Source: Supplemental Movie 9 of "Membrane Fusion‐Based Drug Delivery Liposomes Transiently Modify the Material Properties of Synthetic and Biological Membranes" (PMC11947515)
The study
The authors mix positively charged liposomes, designed to fuse with membranes, with giant artificial vesicles and with living human embryonic kidney (HEK) cells, and use confocal and fluorescence lifetime imaging (FLIM) to ask whether the carriers affect the target membranes.

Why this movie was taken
It is the liposome-treated condition; a separate movie shows untreated control cells. Living HEK cells were prelabelled with FliptR (1 µM), a membrane probe whose fluorescence lifetime reports lipid packing (longer lifetime = tighter, less fluid membrane), washed into isotonic sucrose, and given 500 µM (total lipid) DOTAP:DOPE (50:50) liposomes that carry no dye of their own. Single panel: colour is the fast lifetime, from 3 ns (blue) to 6 ns (red); brightness is photon counts (1 to 100). The clock printed in the frames runs from 0 to 35 min over 8 frames (the caption says 30 min). Whether 0 min is just before or just after liposome addition is not stated. No scale bar.

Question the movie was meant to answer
Do the distribution and lifetime of FliptR in the cells change during exposure to the liposomes, and if so, where and when?

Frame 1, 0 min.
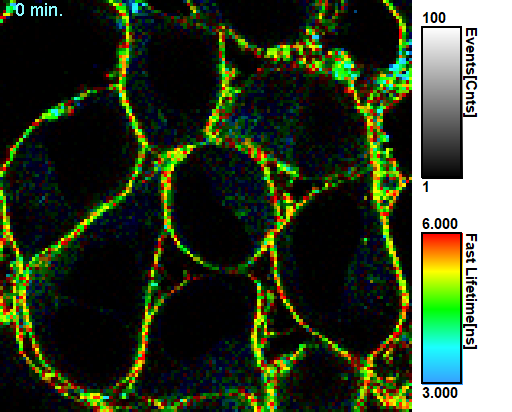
These HEK cells form a close-packed layer, and each is bounded by a plasma membrane whose cholesterol and sphingolipids normally keep its lipids tightly packed. FliptR inserts into that membrane, mainly its outer leaflet; tight packing flattens the probe and lengthens its lifetime, while fluid lipid lets it twist and shortens it. The liposomes bring unsaturated, fluid lipids: DOTAP, whose positive charge draws it to the negative cell surface, and cone-shaped DOPE, which favours membrane merger. Because they carry no dye, they can show themselves only through FliptR. Lipid mixing should loosen the plasma membrane and shorten its lifetime, whereas endocytic uptake should carry probe inward.

At this point the plasma membranes look ordered and intact: FliptR traces thin, continuous outlines and cell-cell contacts, mostly at about 4.5-6 ns, with pixel-to-pixel scatter probably reflecting low photon counts. Little probe has been internalised. The cytoplasm gives only a faint, shorter-lifetime haze, consistent with looser internal membranes or autofluorescence, and the large dark areas are probably nuclei. A few thickened patches at cell edges already read nearer 3.5-4 ns. They could be membrane folds, debris or early liposome contact, since it is unknown whether liposomes are present yet.

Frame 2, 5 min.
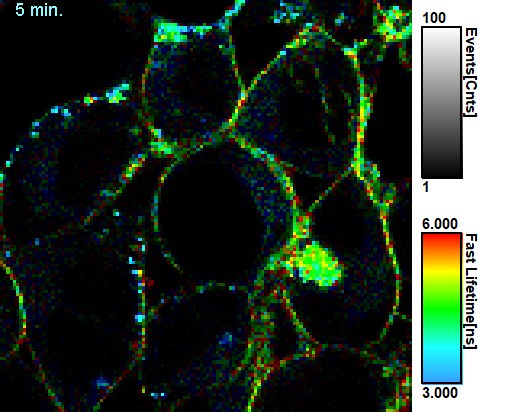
The liposomes appear to have begun acting on the cell surface, but this frame cannot say when. Its image is identical, down to the photon noise, to the one under the 15 min clock, where it fits the cells' drift and the growth of the deposits better. The state at 5 min is therefore probably not recorded, and none of the following changes can be dated to the first 5 min.

The image itself shows an uneven response. Short-lifetime FliptR spots (about 3-3.7 ns) bead the exposed edge of one cell and a cell-cell contact, both nearly continuous, longer-lifetime lines at 0 min. Since the liposomes carry no dye, these are probably docked or hemifused liposomes that have taken up probe, or fluid patches where their lipid has mixed into the plasma membrane. Many outlines between the spots are dimmer and shorter-lived than at 0 min. Probe transfer into the large excess of liposome lipid could explain this, but the cell profiles have changed too, so focus may contribute. A dense mass at a multicellular junction reads about 4.5-5 ns, closer to cell membrane than to the spots; it may be a fold, a bleb or a mixed-lipid aggregate.

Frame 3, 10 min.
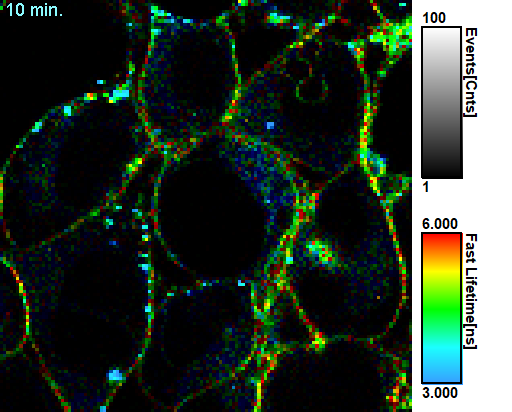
This is the first reliably dated view after 0 min, and by now the membranes carry fluid, short-lifetime lipid in patches. FliptR spots at about 3-3.7 ns bead the exposed edge of one cell and a cell-cell contact, both nearly continuous lines at 0 min, and the rounded cell's free cap has a thin deposit near 3.6-4.4 ns. Their confinement suggests docked or hemifused liposomes that have taken up probe, or slowly mixing aggregates, because fully merged lipid should spread along the membrane within minutes.

The rest of the plasma membrane has changed as well. Most outlines are dimmer than at 0 min, and the field's mean lifetime has fallen from about 5.0 to 4.7 ns, although many stretches still read 4.5-6 ns. Probe leaving for liposome lipid, with some fluid lipid entering the membrane, would fit; the cell profiles have shifted, so focus may account for part of the dimming.

The central cell's perinuclear haze is weighted to shorter lifetimes than at 0 min, which could be early endocytic delivery of probe or just a different optical plane. A small, separate mass near 4.5 ns has appeared beside a multicellular junction where there was none; it may be a fold, a bleb or an aggregate.

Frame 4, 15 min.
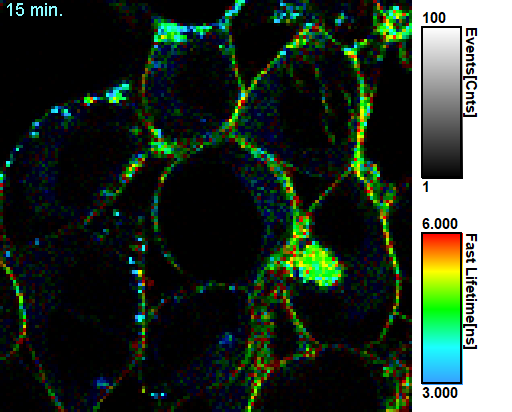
The liposome deposits persist and thicken at surfaces open to the medium, while most cell-cell contacts keep much of their tightly packed lipid. The rounded cell's free cap gains most: its thin deposit becomes a thick patch at about 3.5-4.3 ns, with roughly twice the bright area. The spots on the exposed edge cover about the same length as at 10 min, but the membrane between them has faded, so the edge as a whole reads shorter (median about 4.3 to 4.0 ns). Persistence over 5 min supports docked or slowly mixing aggregates rather than lipid that has merged and spread. Many contacts still read about 4.5-6 ns, though the beaded one remains spotted; liposomes probably reach free surfaces and loose clefts most easily.

The dense mass has grown more than threefold in area and now joins the junction, at about 4.5-5 ns. It could be a membrane bleb or fold, a mass moving into the plane, or an aggregate rich in cell lipid. The central cell's perinuclear haze has fallen back, weakening the hint of endocytic delivery.

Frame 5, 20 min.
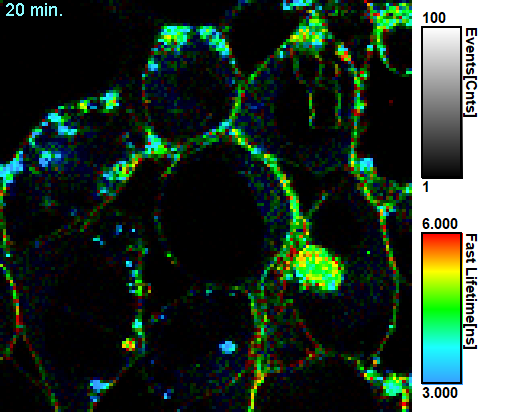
The short-lifetime FliptR signal is now growing fast, and appears inboard of the cell edge as well as on it. On the exposed edge, separate spots have thickened into patches at about 3-3.8 ns, tripling their bright area, and a new cluster near 3-3.5 ns lies within that cell's outline. In two other cells, smudges that were faint at 15 min are compact, bright spots of about 3-3.4 ns, one well inside its cell's outline. The other, at a cell edge, was probably already bright at 10 min, so movement through the focal plane contributes there. The interior spot is the best hint so far of endocytic uptake of probe-bearing liposomes, but patches on a sloping upper or lower surface could look the same in one optical section.

The effect also reaches cell-cell corners. One beside the rounded cell has brightened as its brightest part shifted from about 4.4 to 3.9 ns, and the opposite corner shows a smaller shift, probably as liposomes enter the clefts or their fluid lipid mixes in locally. Many contact stretches still read about 4.5-6 ns, but they make up less of the bright outline than at 15 min, so packing is loosening unevenly. The dense mass is largely unchanged, with no sign that it is taking on the short lifetime of the spots.

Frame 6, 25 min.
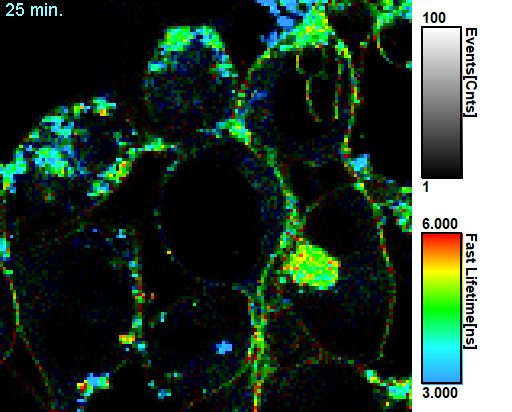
The liposome-exposed cell is gathering probe-rich, fluid lipid ever further inboard of its free edge. The small cluster seen there at 20 min has grown into a broad, bright patch that nearly joins the edge deposits. Its lifetime now spans about 3.3-4.3 ns, somewhat longer than before, so cell lipid and liposome lipid may be mixing there. Endocytic accumulation is plausible, but so is a carpet of docked liposomes on a sloping surface. The neighbouring rounded cell urges caution: its side and basal outlines have blurred while grainy signal fills its profile, as if the section now grazes its membrane.

The compact spot inside a lower cell stays near 3 ns, so it has not visibly mixed with ordered membrane. A large, bright deposit near 3 ns beside an upper multicellular junction, where there was only weaker signal, probably marks a liposome aggregate arriving or coming into focus.

The corner that read shortest at 20 min has dimmed, and its brightest part is back near 4.2 ns, as if an aggregate left the section. The rounded cell's opposite corner has instead brightened and shortened to about 4.3 ns. The dense mass and many contacts keep longer lifetimes.

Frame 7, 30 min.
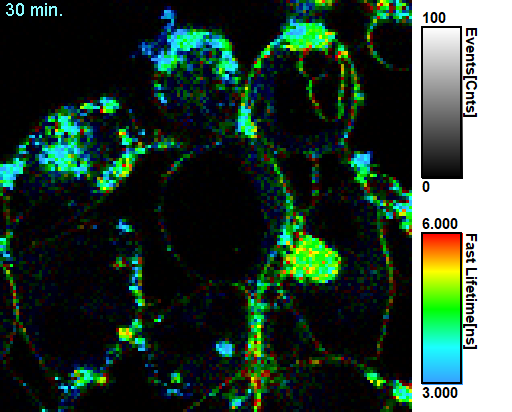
The liposome lipid is now loading most heavily onto the rounded cell's free surface. Its apical cap has shifted from about 4.1 to 3.65 ns, and a plume near 3 ns projects from it into the medium. Being outside the cell, the plume is most likely a tethered liposome aggregate that has drawn FliptR from the membrane, showing that short-lifetime signal need not mean uptake. The shifted cap fits local lipid mixing, or docked liposomes overlapping the membrane within a pixel. The bright deposit by the upper junction has meanwhile lost most of its signal there, as a loosely held aggregate would.

The exposed cell's inboard patch is denser and about half again as large, still about 3.3-4.4 ns, and remains beneath its free edge without visible spread through the cytoplasm. The compact spot in the lower cell stays put near 3-3.3 ns but has enlarged, as a growing aggregate or an endosome receiving more lipid might.

The corner between the rounded cell and its upper right neighbour continues to shorten, its brightest part now near 3.9 ns, so this contact shows a sustained change. Many contacts and the dense mass still read about 4.5 ns or more, but the longest lifetimes are becoming scarcer along the outlines, so membrane order is persisting only in part.

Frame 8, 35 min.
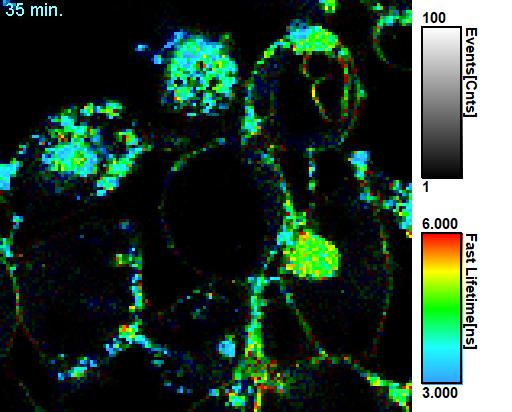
The rounded cell changes most: its profile, slowly brightening since 20 min, fills within 5 min with bright FliptR at about 3.5-4.3 ns, broken by small dark holes. Its membrane may have failed, letting probe and fluid lipid flood internal membranes around unstained vacuoles; in a companion movie at the same lipid dose, some cells admit a water-soluble dye. However, its profile is also smaller and its basal side has withdrawn, so the section may instead graze a liposome-coated upper surface. The plume has shrunk to fragments outside the cell.

The short lifetime is also reaching more cell-cell contacts. The band beneath the exposed cell's inboard patch now reads mostly about 3.4-4.2 ns, the upper part of the long lower contact has gained stretches near 3.9 ns, and a continuous short-lifetime line now links the lower end of the beaded contact to the free edges of two lower cells. Local lipid mixing or liposomes wedged in the clefts could explain these. Longer lifetimes remain in the lower part of that contact, the dense mass and some thin, dim outlines. The lower cell's compact spot has enlarged again, at about 3.2-3.7 ns, but its uptake is still unproven.

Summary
HEK plasma membranes are normally tightly packed with cholesterol and sphingolipids, so FliptR gives a long lifetime there. Cationic DOTAP should draw liposomes to the negative cell surface, and fluid, cone-shaped DOPE should favour merger. At 0 min the cells had thin, continuous membranes, mostly at about 4.5-6 ns. The 5 min image duplicates the 15 min one and probably belongs there, so the onset is dated only to between 0 and 10 min. By 10 min short-lifetime spots (about 3-3.7 ns) beaded an exposed edge and one contact, probably docked or hemifused liposomes that had taken up probe, and most outlines had dimmed. From 15 to 20 min deposits thickened into patches on free surfaces, with compact spots inside some cell outlines. From 25 to 35 min the exposed cell built up a broad inboard patch at about 3.3-4.4 ns, a plume near 3 ns formed outside the rounded cell (30 min), and that cell's profile then filled with signal (35 min). Several contacts shifted toward 3.5-4 ns late on, while other outlines grew thin and dim. Fluid lipid thus accumulated in patches, probably faster than it mixed into the membrane, while the membrane as a whole lost its longest lifetimes.

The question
Yes for both distribution and lifetime; the mechanism stays open. The field's mean lifetime falls from about 5.0 ns (0 min) to 4.7 (10 min), 4.4 (20 min) and 4.2 (35 min), and bright pixels below 4 ns rise from 7 to 38%. The change is strongest at free edges, then inboard of them and in some contacts. Thin outlines also lose their longest lifetimes, but some contacts and the dense mass remain near 4.5-5 ns at 35 min. Untreated control cells keep continuous outlines at about 5.2 ns for 30 min, without short-lifetime deposits, which supports the liposomes as the cause, although the control is displayed on a five-fold higher count scale. The movie does not separate softened cell membrane from attached liposomes holding probe, nor endocytosis from deposits on sloping surfaces. Dye-labelled DOTAP:DOPE liposomes can fuse with plasma membranes, but uptake without an aromatic additive has been described as mostly endocytic [PMC5855568], so route cannot be assumed. Focus and cell shape drift, dim membranes give few photons, and the time of addition is unstated.

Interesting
1. The upper right cell contains longer-lifetime loops: a small ring at 10 min, elongated outlines at 15-35 min. They could be infolded plasma membrane, large vacuoles or an engulfed neighbour. I am confident they are there, not of their origin or of any link to liposomes. Z-stacks with an impermeant fluid dye would show whether they open to the medium.

2. The dense mass is absent at 0 min, small at 10 min and large by 15 min, then stays near 4.5-5 ns while nearby contacts shorten. It may be a bleb or membrane stack rich in cell lipid and poorly reached by liposomes, though focus could contribute to its appearance. Confidence is low; plasma membrane and liposome labels plus electron microscopy would test it.

3. The rounded cell shrinks and fills with signal around dark holes at 35 min, while its neighbours do not. This could be membrane failure with vacuolation, or a section grazing its coated surface. A companion movie at the same dose shows some dye-permeable cells and large liposome aggregates, so both are plausible. Confidence in injury is low to moderate. Propidium iodide, annexin V and z-stacks, compared with controls, would decide.

